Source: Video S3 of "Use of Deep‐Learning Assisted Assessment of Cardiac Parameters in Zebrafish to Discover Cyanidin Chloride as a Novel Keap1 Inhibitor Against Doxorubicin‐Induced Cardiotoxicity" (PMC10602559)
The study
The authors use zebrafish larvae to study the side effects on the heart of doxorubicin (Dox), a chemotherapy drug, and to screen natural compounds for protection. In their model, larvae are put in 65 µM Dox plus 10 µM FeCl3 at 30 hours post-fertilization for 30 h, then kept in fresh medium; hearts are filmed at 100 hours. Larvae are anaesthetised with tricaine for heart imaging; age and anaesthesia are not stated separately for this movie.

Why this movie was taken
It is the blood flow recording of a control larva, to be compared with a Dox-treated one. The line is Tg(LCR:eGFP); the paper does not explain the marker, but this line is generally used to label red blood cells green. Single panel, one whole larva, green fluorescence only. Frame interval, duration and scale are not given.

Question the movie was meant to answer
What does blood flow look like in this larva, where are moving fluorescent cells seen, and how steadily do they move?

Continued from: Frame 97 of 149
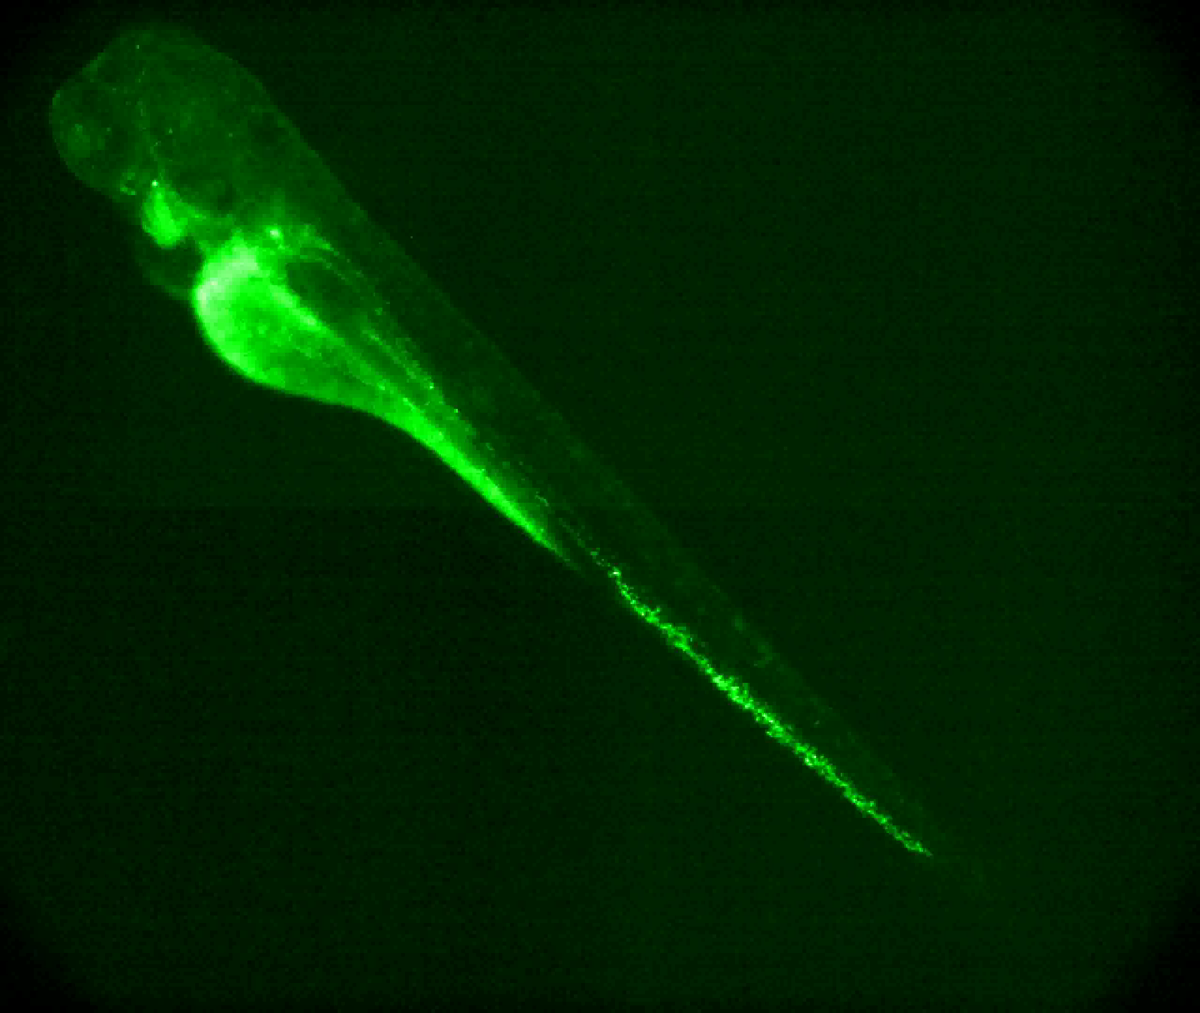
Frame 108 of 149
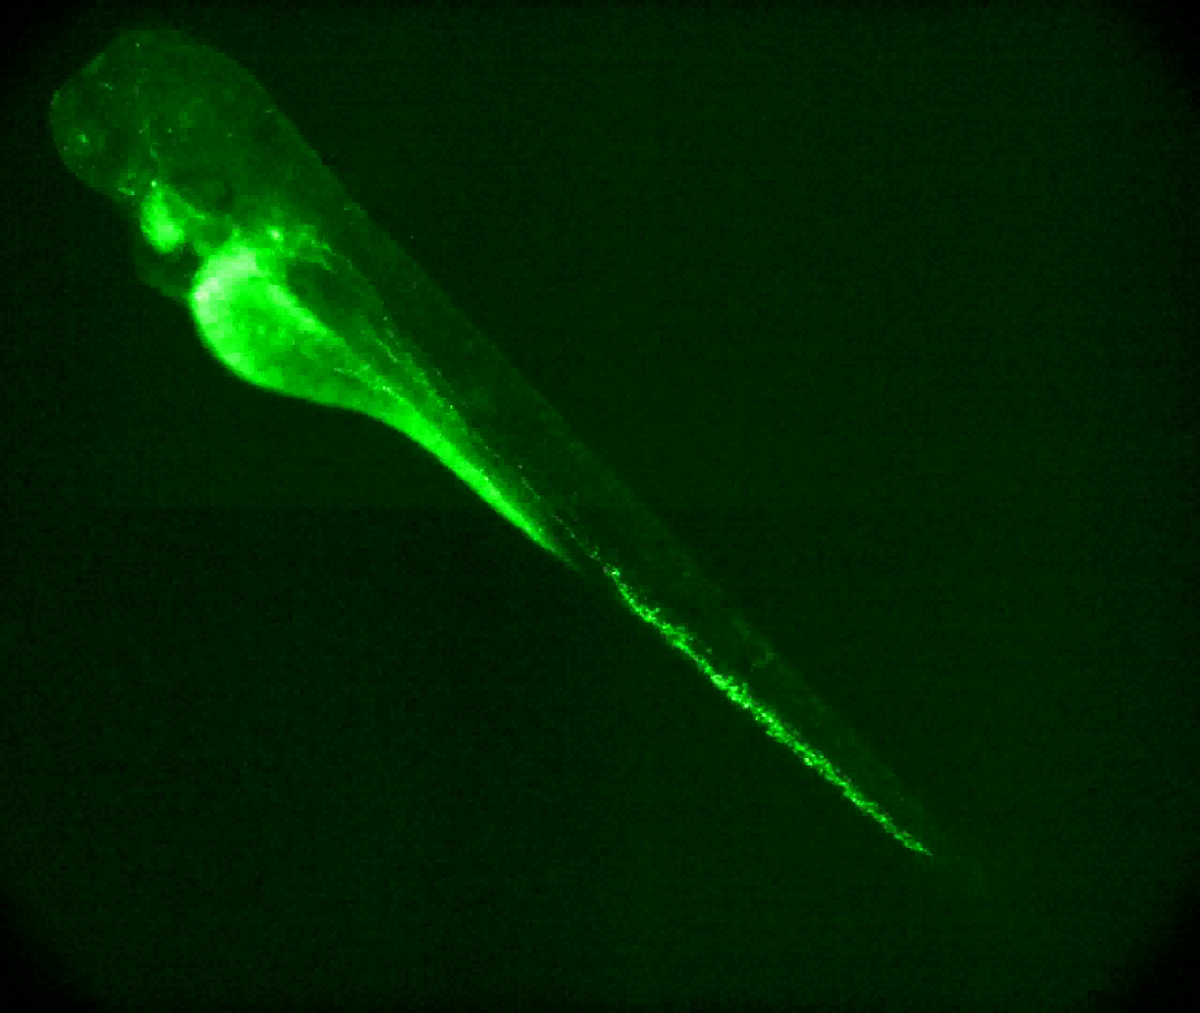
The two bright specks near the start of the yolk extension are moving red cells, not fixed fluorescence: they keep advancing headward in the cardinal vein, and the finer beaded row behind them closes along the same track. Part of their apparent respacing comes from a small shift of the whole larva in the first half of the interval. On the sparser dorsal track, cells step tailward through the middle of the interval, about three times as fast as the venous cells beside them, again as expected in the aorta. By contrast, the bright spot above the front of the yolk stays put throughout, so it is probably a fixed source or a constantly filled vessel junction.

The heart fills: its labelled pool is short, then a longer drop around frames 102 to 107, and begins to shorten at the end. This rounded shape persists while fine detail is sharp, so sharpening alone does not make the heart look angular.

Red cells again outline the yolk-flank vessels in a distinct row, supporting continued gut perfusion. The tail band changes little.

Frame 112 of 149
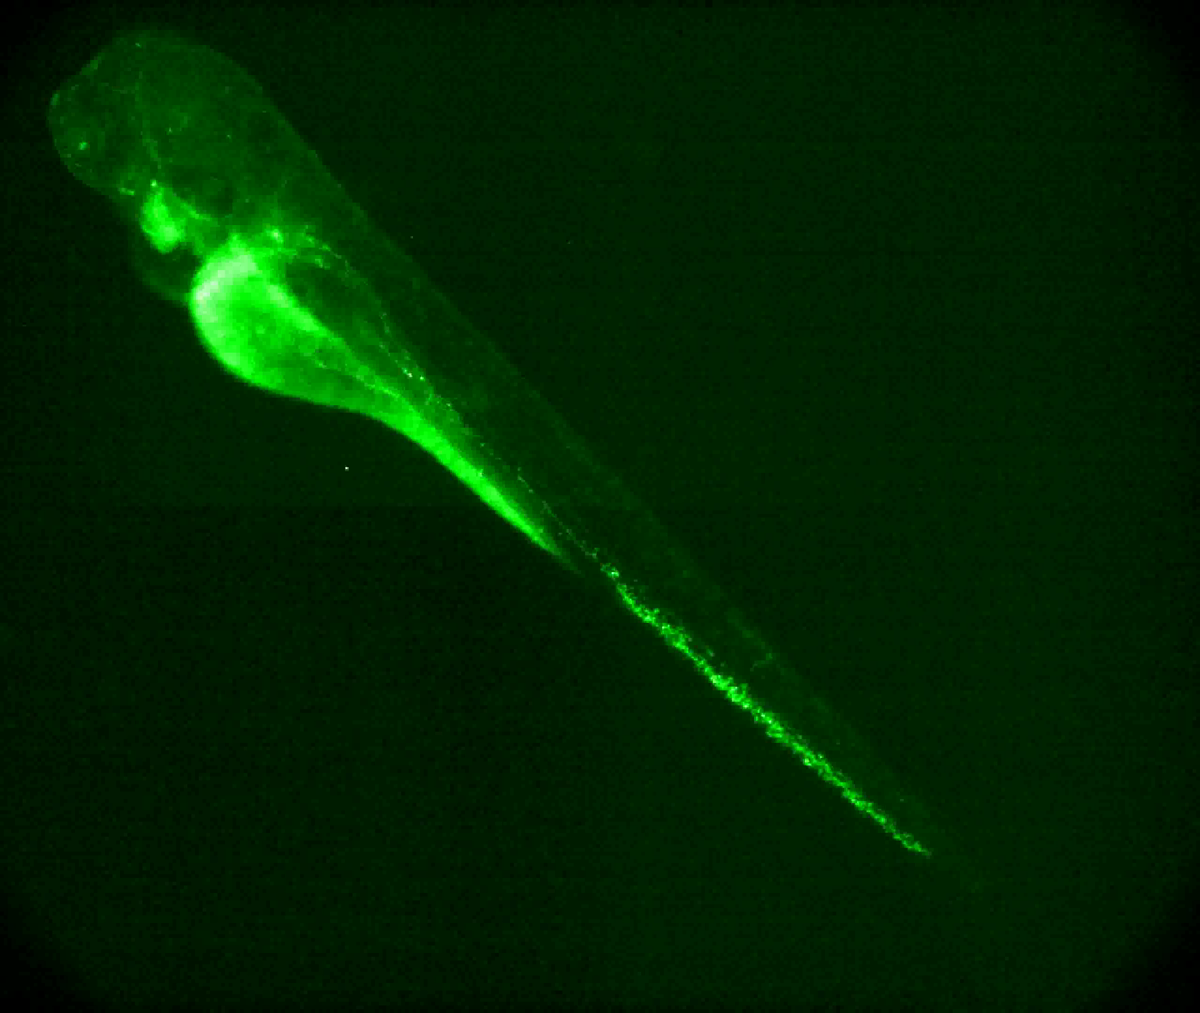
The heart empties: its labelled pool is already shorter than its fullest at the start, slightly narrower one frame later, and angular with a less even edge in the last two frames, while the bright point at its tip stays fixed. The narrowing spans several frames and continues directly from the preceding full state, so it is the emptying half of one beat.

Near the start of the yolk extension a few bright specks stay nearly in place over the last two frames. The second of the bright venous pair has now come forward to this point, where the first passed earlier, so successive slow cells explain why the same spot lights up again. The row over the probable swim bladder fills in, while the yolk-flank row becomes less beaded. The tail band shows no pooling.

An isolated bright point outside the larva cannot be blood and is probably detector noise, so the one-frame speck at frame 67 is weaker evidence for a passing cell.

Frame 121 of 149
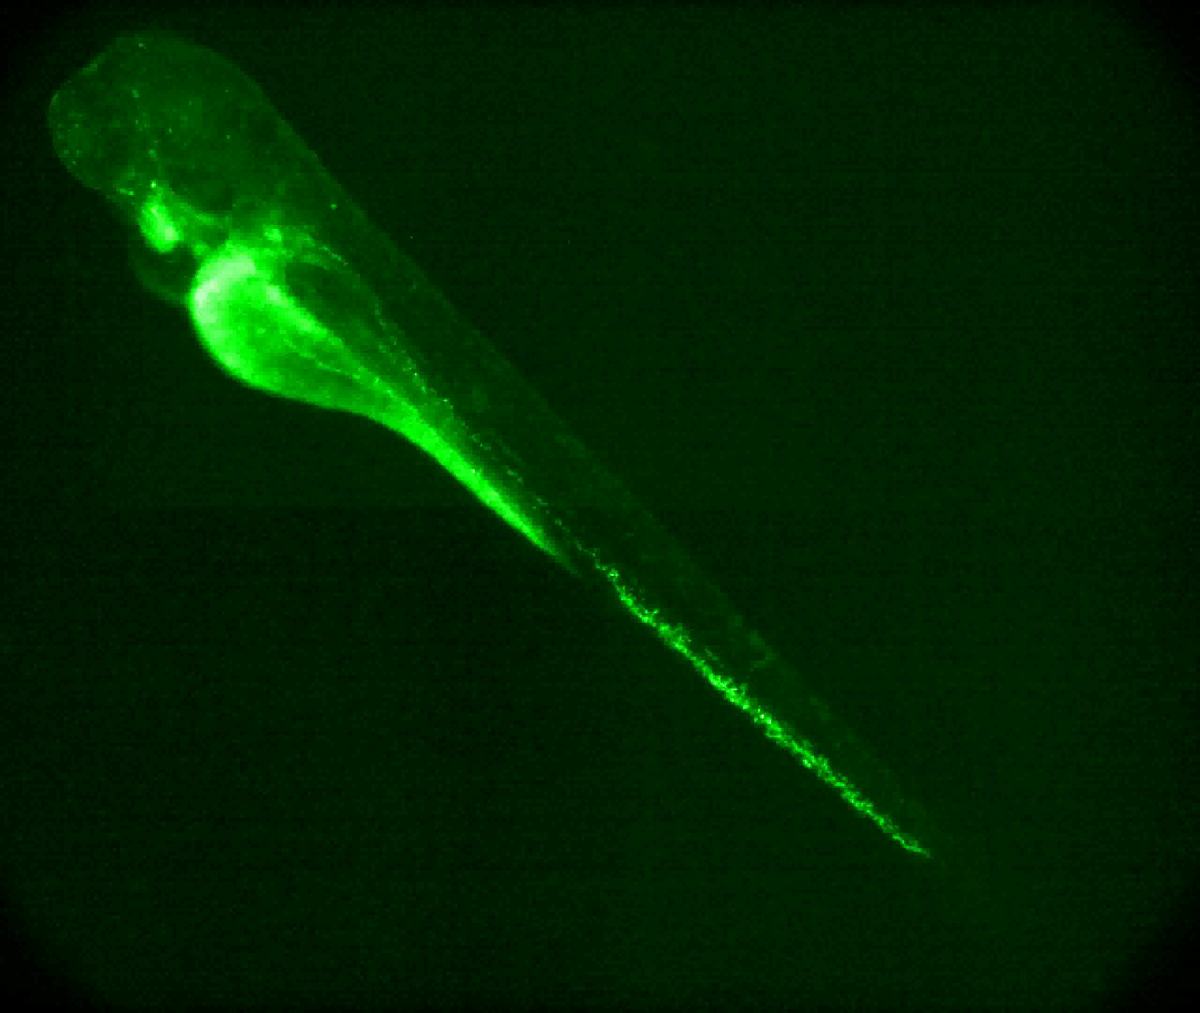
Red cells keep travelling headward in the trunk vein, and the bright one near the start of the yolk extension moves slowly on, with a finer beaded row following along the same track. The first bright cell crossed this place earlier and the second now does the same, so it is a stretch where flow is slow, not a blockage. By the end, two roughly parallel rows run beside the extension. The ventral one carries cells headward and the sparser dorsal one tailward, which supports the aorta-and-vein reading.

The heart fills and empties: its labelled pool becomes a full drop with a bright tailward end around frames 115 to 119 and is slim again at the end, about 12 frames after the previous beat.

In the head, signal on the fine line beside the heart moves from the head toward the heart, so this line is probably a vein draining the head. Other head specks appear late, but some sit in the lens and so does finer detail, so head perfusion cannot be compared. The yolk-flank row persists, and the tail band shows no pooling.

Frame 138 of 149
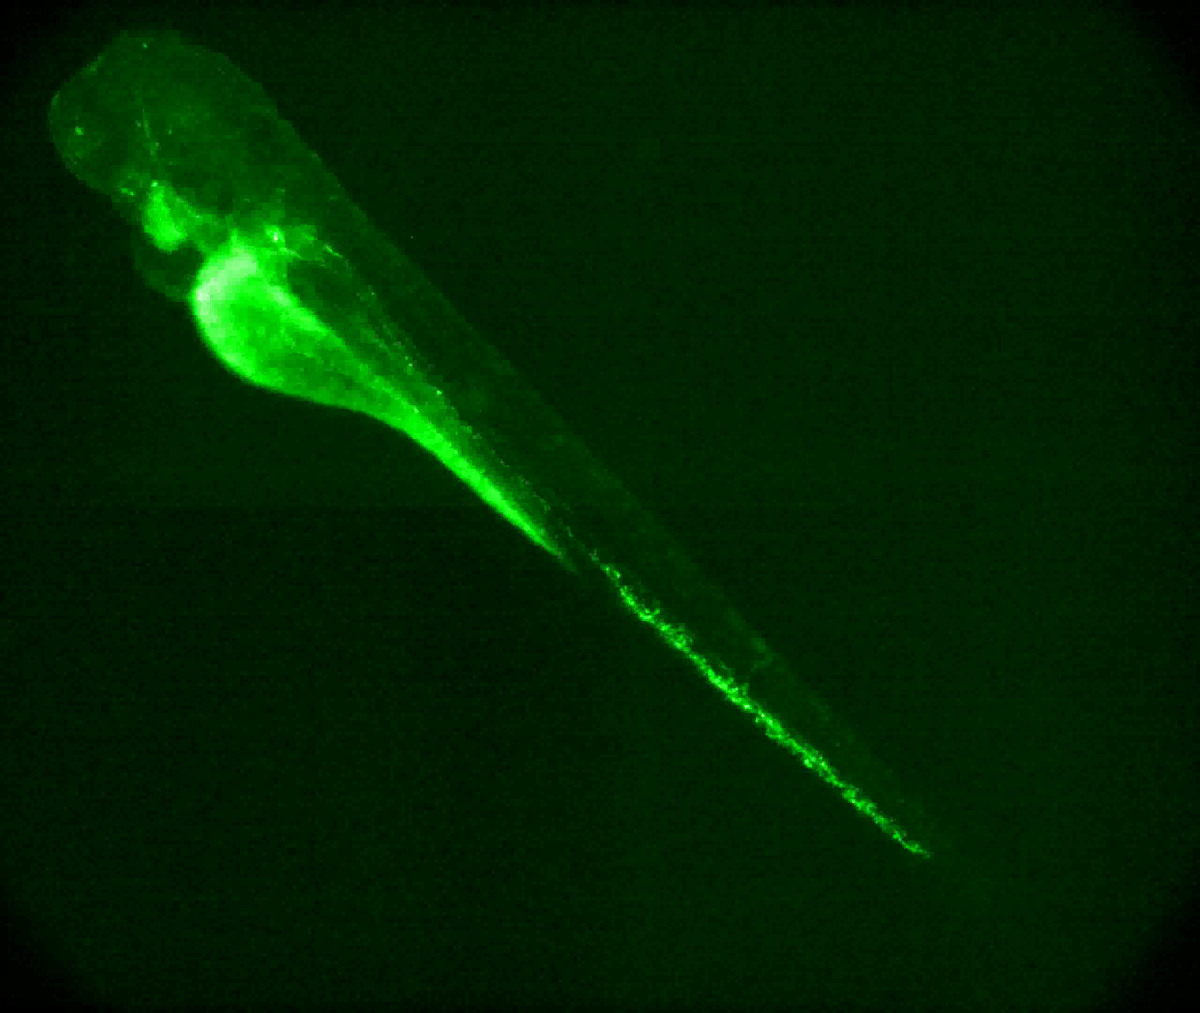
The heart fills and then empties once more. Its labelled pool is slim at first, is a fuller drop with a bright tailward end around frames 127 to 131, then becomes shorter, broader toward the head and more angular. Loss of that bright end suggests blood has been redistributed within the heart, although an overlapping atrium could contribute to the broader shape.

Near the start of the yolk extension the bright venous cell creeps on by about 1% of body length, which is why one speck remains close to that place at the end; smaller cells around it pass in and out of view. Over the probable swim bladder the row loosens, while two close rows reappear behind it, as at frame 97.

Signal on the line into the head again moves toward the heart, as expected for a vein draining the head; it leads to the bright point at the heart's headward tip, so that point may lie on this vein rather than in the outflow tract. The spot above the front of the yolk persists and shows short branches, favouring a filled vessel junction. The tail band shows no pooling.

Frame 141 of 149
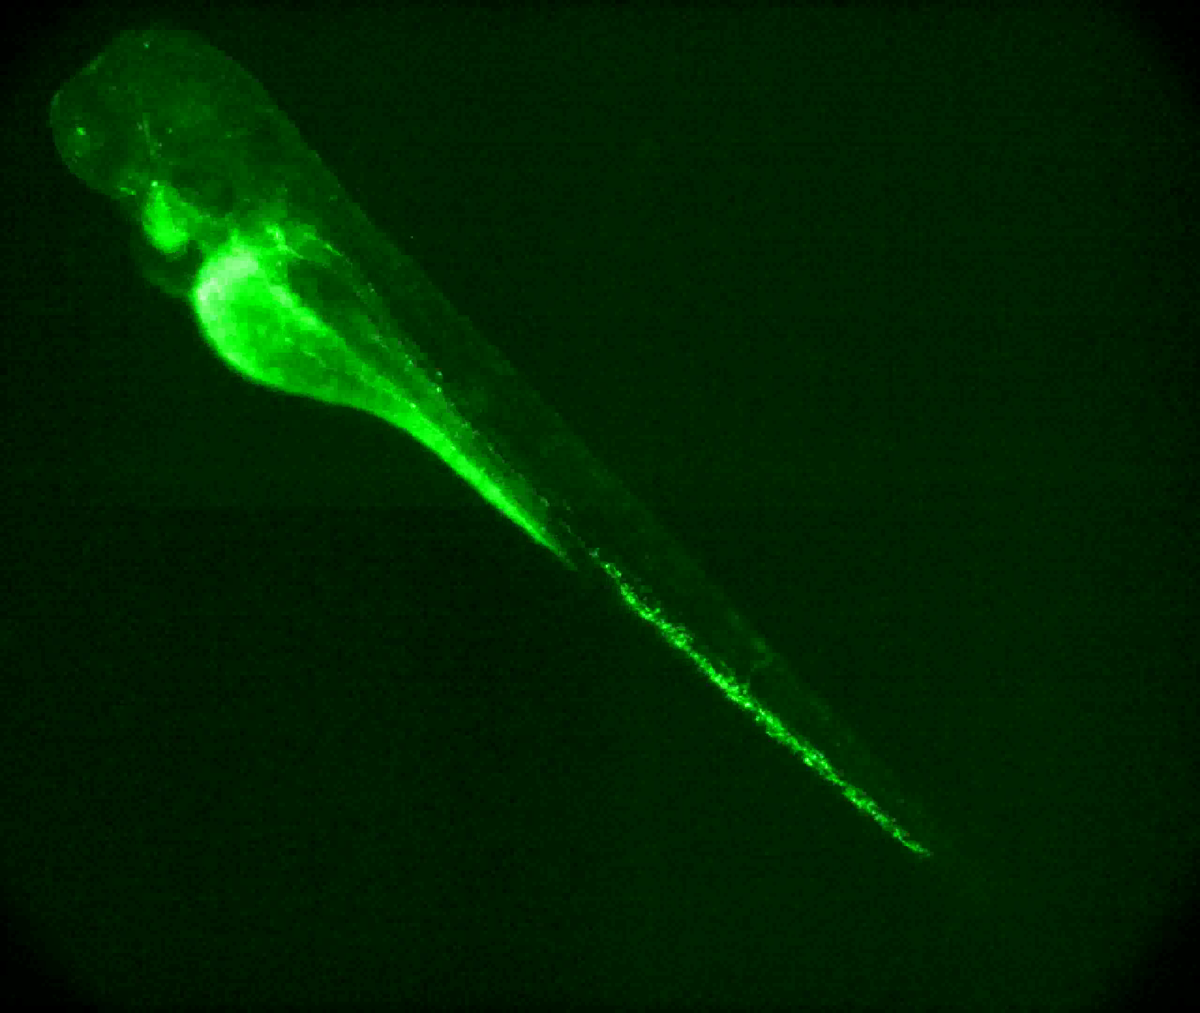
The heart refills: its labelled blood pool goes from short, broad and angular to a longer drop over the first step, then keeps a smooth, bright tailward end while the bright point at its tip stays fixed. This reverses the emptied shape from frame 138 and follows the previous filling by roughly 12 to 14 frames, so it is the next beat. Trunk specks stay about equally distinct, so sharpening is a poor explanation.

Among the vessels above the front of the yolk, the bright spot stays in place with its short branches, again favouring a vessel junction that remains filled with red cells.

Red cells keep their slow headward drift in the trunk vein. The two specks now visible near the start of the yolk extension fit the bright pair, still in order. On the sparser dorsal track a cell steps tailward, as expected in the aorta. The row over the probable swim bladder becomes more continuous, and a faint yolk-flank row is visible. The tail band shows no pooling.

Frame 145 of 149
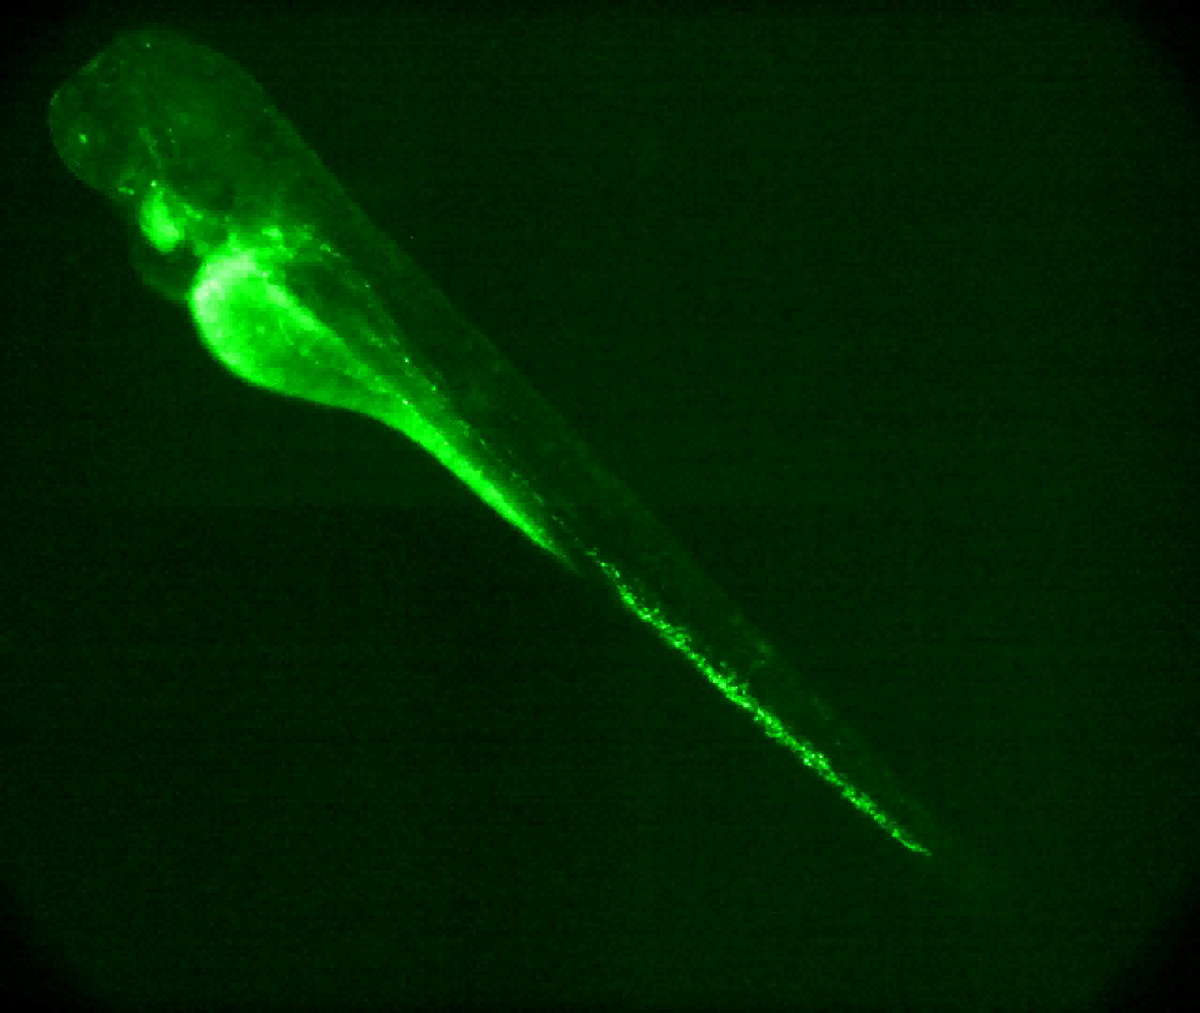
The heart stays filled for most of this interval and then begins to empty: its labelled pool keeps a smooth drop shape with a bright tailward end until the last step, when it becomes slimmer and more angular while the point at its tip stays fixed. Fine detail sharpens in the same step, but the change comes when the steady cycle of the earlier beats predicts an emptying, so a beat is the better reading.

Near the start of the yolk extension the two bright specks look nearly fixed because they are moving very slowly: the tailward one advances only a few thousandths of body length headward, with its partner ahead. The headward one is the brighter by the end, which suits a cell shifting in focus as it moves.

Over the probable swim bladder and at the branched junction in front of it, continuous lines break into separate specks, as red cells respace within the same vessels. The tail band shows no pooling.

